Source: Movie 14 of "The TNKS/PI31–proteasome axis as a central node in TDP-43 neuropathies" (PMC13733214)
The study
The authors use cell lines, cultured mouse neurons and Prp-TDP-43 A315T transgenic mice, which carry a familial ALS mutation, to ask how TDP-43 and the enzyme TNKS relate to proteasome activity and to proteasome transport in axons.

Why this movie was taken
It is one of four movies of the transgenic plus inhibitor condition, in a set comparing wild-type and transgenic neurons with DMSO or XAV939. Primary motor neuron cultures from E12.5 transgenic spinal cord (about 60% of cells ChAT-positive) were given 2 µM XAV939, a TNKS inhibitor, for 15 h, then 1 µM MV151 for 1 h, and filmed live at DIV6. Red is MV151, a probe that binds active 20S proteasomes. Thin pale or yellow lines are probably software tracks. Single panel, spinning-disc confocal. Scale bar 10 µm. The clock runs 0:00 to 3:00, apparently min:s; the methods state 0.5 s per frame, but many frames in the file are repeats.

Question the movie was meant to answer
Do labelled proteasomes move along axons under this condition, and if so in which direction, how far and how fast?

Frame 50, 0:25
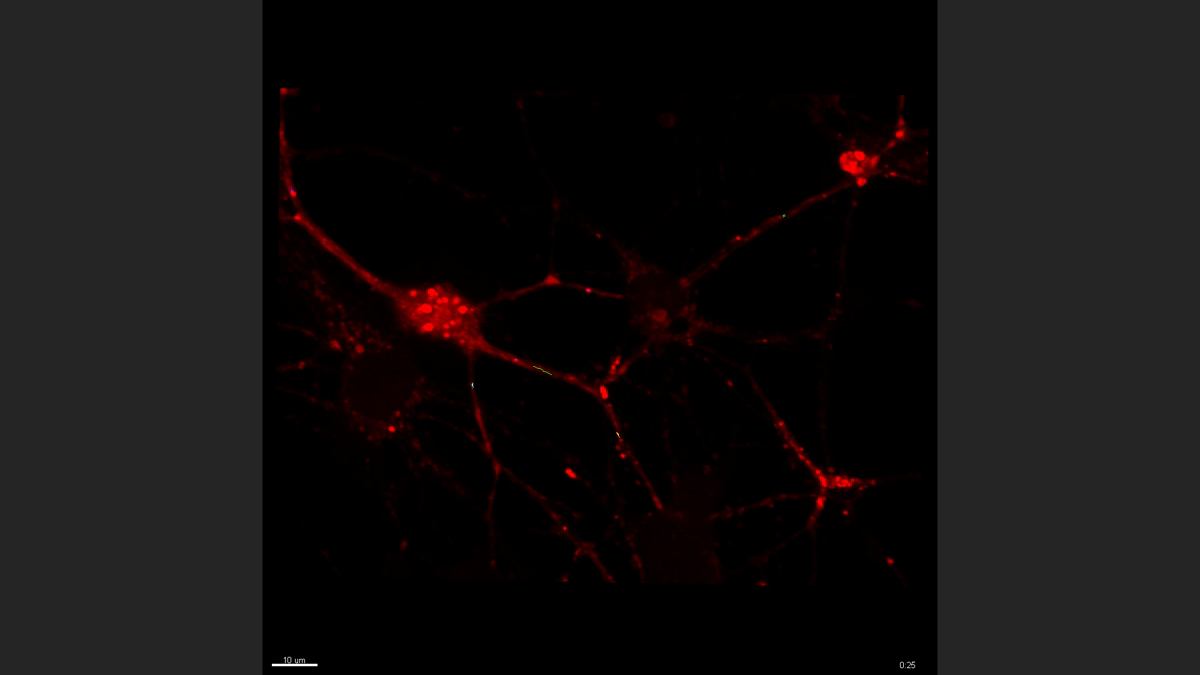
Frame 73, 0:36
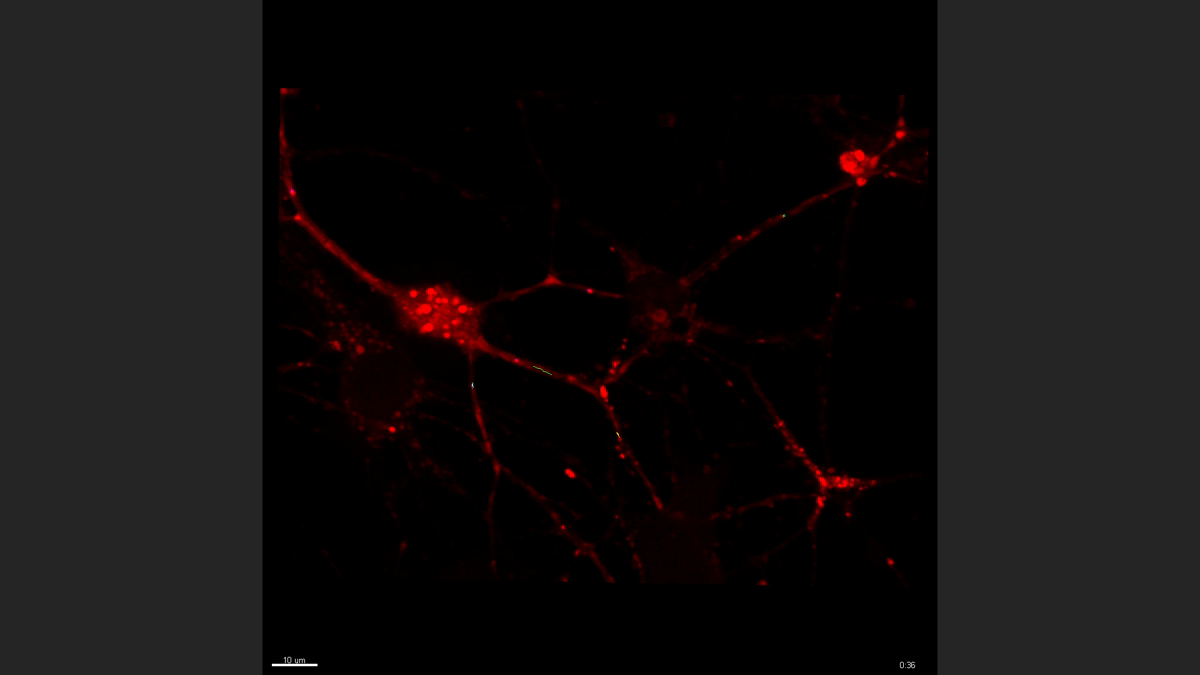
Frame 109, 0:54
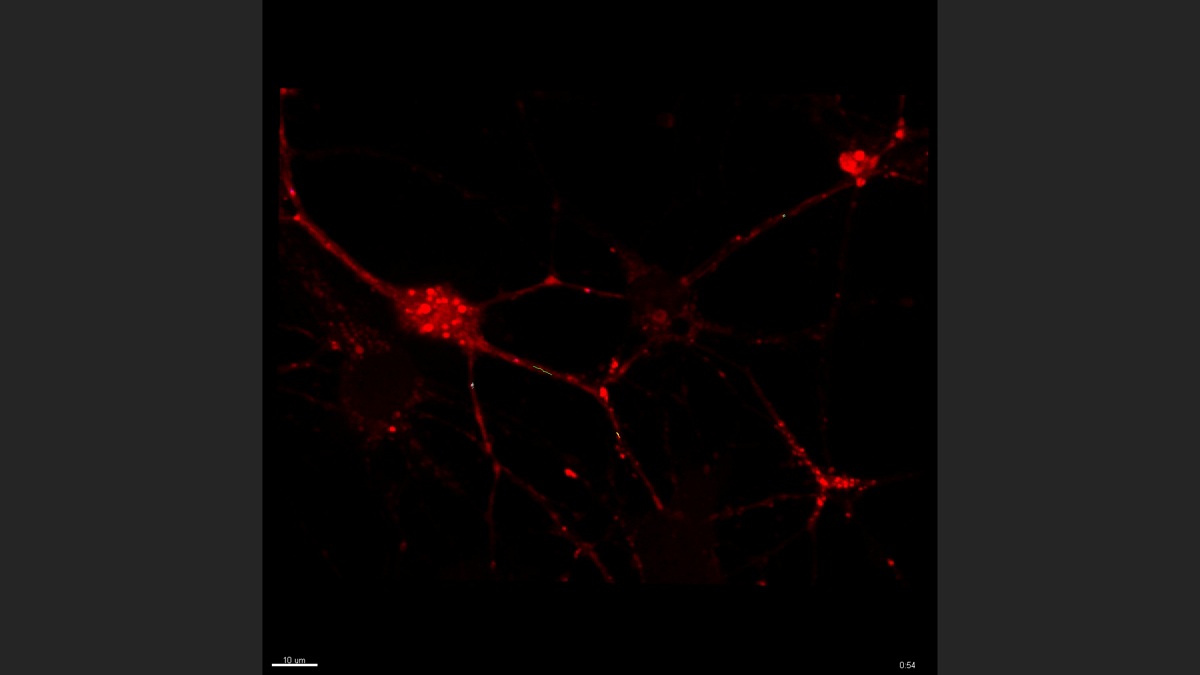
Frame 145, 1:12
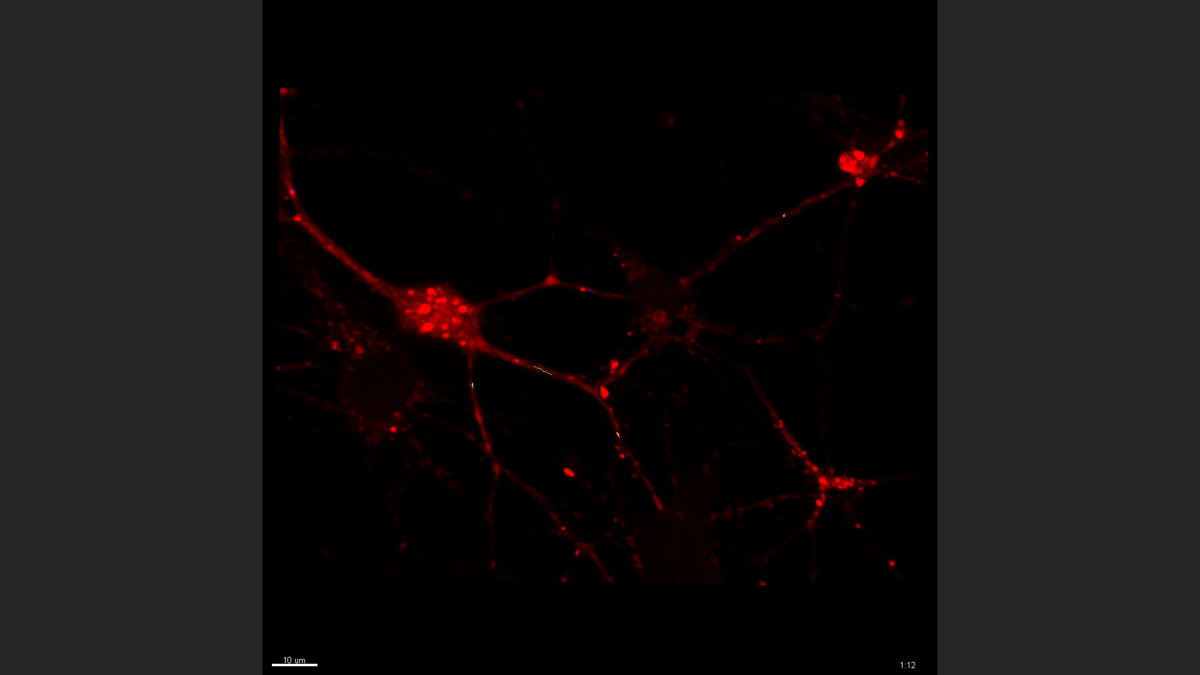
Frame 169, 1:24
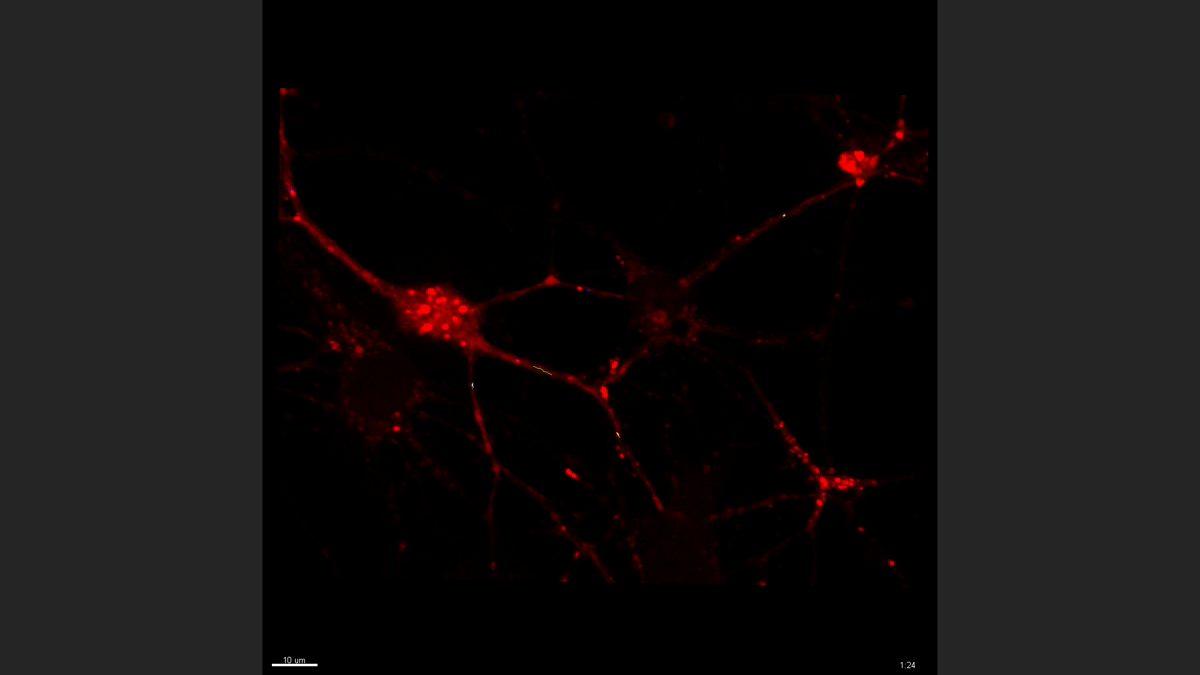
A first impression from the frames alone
Cargo mostly enters this body by one process and leaves by another, as if in a one-way through-flow. Seen in this movie (tracked in the notes): labelled puncta run toward the body on faint process(es) at 0:14-0:24, 1:37-2:04 and 2:36-2:52. Every long run on the long process goes away from it (from 0:00, 0:16 and 2:19). One arrival at about 2:04 precedes a departure at about 2:19. Inference: a single axon with uniform microtubules may pass over or through this body, so 'inward' and 'outward' would be one direction of travel. Alternatively, a true soma may receive on one neurite and send on another. A small outward movement near the body at about 1:12-1:24 is a possible exception, and the inward runs may not all use the same process. Run numbers are small and no carrier was followed through the body. If the first reading holds, the direction calls here would be wrong.

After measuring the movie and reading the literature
No through-flow shown at the bright body
Three glowing proteasome spots ran toward a bright lump on one thin branch and three fast ones ran outward along another, but none of the six was seen to cross the lump, and at least one dim spot crept the opposite way on the second branch, so a one-way stream is not shown.

Limits first: no run was followed through the bright body (0 of 6 main runs), and neither fibre identity, nucleus nor microtubule polarity can be tested in this film. It holds only 31 distinct images, 6 s apart.

The main runs are there. On the faint upper-left strand three spots run toward the body over 8 to 14 um, one of them ambiguously linked. On the long process three fast spots run outward; one, first seen 6 um out, reaches 40 um at about 0.9 um/s. Fast motion is biased as the reader said: on the strand, inward p=0.013 and outward p=0.68; on the long process, outward beats every shuffle while inward does not reach the null's 95% level.

The stricter statement fails. The reader wrote that every long run on the long process goes away. One of the four counted goes the other way: a dim spot creeps about 11 um toward the body from 1:18 to 2:36, at about 0.14 um/s and 10-35 times local noise, above the authors' 0.1 um/s threshold. Its statistics are mixed. It beats all shuffles in a window chosen after seeing it and gives p=0.007 in the outer part of the process, but p=0.14 over the whole process, and the first scan missed it. It stays at least 28 um from the body. On the strand, one of four runs goes outward, 3 um only, and that is not significant. A fast inward scan hit on the long process (p=0.026) was not tied to a spot.

With 3 in and 1 out against 1 in and 3 out, the processes do not differ (p=0.49); without the exceptions, p=0.10. The sample is too small to call either process one-way.

Passage is not shown. Inward spots stop about 8 um from the start of the long process; one parks there. Only one of three outward runs was first seen near the body, and one arrival-departure pair is plausible in time. The body is about 8 by 5 um, lobed and saturated, and at least five processes meet there by eye.

I infer ordinary two-way transport on several meeting fibres, about 70%. The source paper already reports both directions in these axons. Supplementary figures S1-S6 were viewed and none shows this movie; main Figs 8 and 9 were unavailable. Passage from dendrites to axon is proposed for BACE1 endosomes. Other movies could not test this pattern. One caution stands: at this unidentified body, anterograde and retrograde labels are unsafe.

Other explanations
1) One axon with uniform microtubules over or through the body: about 13%. For: the fast-run bias above; G ends about 1:54-2:00 and E appears at 2:18 beyond an 8.3 um gap. Against: C parked; after A no fast spot appears near the body until image 23; no continuous fibre traced. Axons carry cargo both ways, so opposite runs do not exclude an axon, only the one-way claim. 2) True soma receiving on one neurite and sending on another: about 8%. For: such routing is proposed for endosomes. Against: the bright object is 8.3 x 4.9 um with lobes and a separate 2 um bead, versus 12.5 x 9.6 um for the bright core of the neighbouring soma; the strand may belong to the dim granular area beside it. No nuclear stain. 3) Mislinking from 6 s sampling: about 9%. G is ambiguous; with 4-8 um hops identity is inferred. Drift is excluded.

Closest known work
PMC13733214 (opened, passages): same movies; reports two-way axonal proteasome transport, the ordinary reading here; does not describe this body. PMC4031619 (opened, passages): BACE1 in hippocampal neurons moves both ways in dendrites and axons and is proposed to pass from somatodendritic compartment to axon by transcytosis; same idea of in on one process and out on another, different cargo and neurons. PMC5856830 (opened, passages): TrkA endosomes from axons reach soma and dendrites; different cargo. Left as new: only an unproven pairing of fast inward and fast outward proteasome runs at one unidentified body, n=3 and n=3.

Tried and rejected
Kymograph across the body: not made, as it is saturated on display. Pairing arrivals with departures: A, no new fast departure near the body; G before E by about 18-24 s, a single plausible pair; C, none before the film ends. Slow-motion scans gave mixed results depending on window. In the broad slow scans the outward hits (9.7 vs null 95% 9.5; a check, p=0.013) start 1-2 um from the body and may be edge or bead drift; a bead at 4.8 um drifts to 8.5 um, also outward. The central neurite shows no significant slow motion either way (in 0.16, out 0.63), so my earlier by-eye statement that it moves both ways is dropped. My earlier argument that other movies' neurites are mostly one-way is also dropped as evidence, the scan being uninformative. Runs on a second upper strand were not linked. A true 0.5 s interval would give about 11 um/s, implausible.

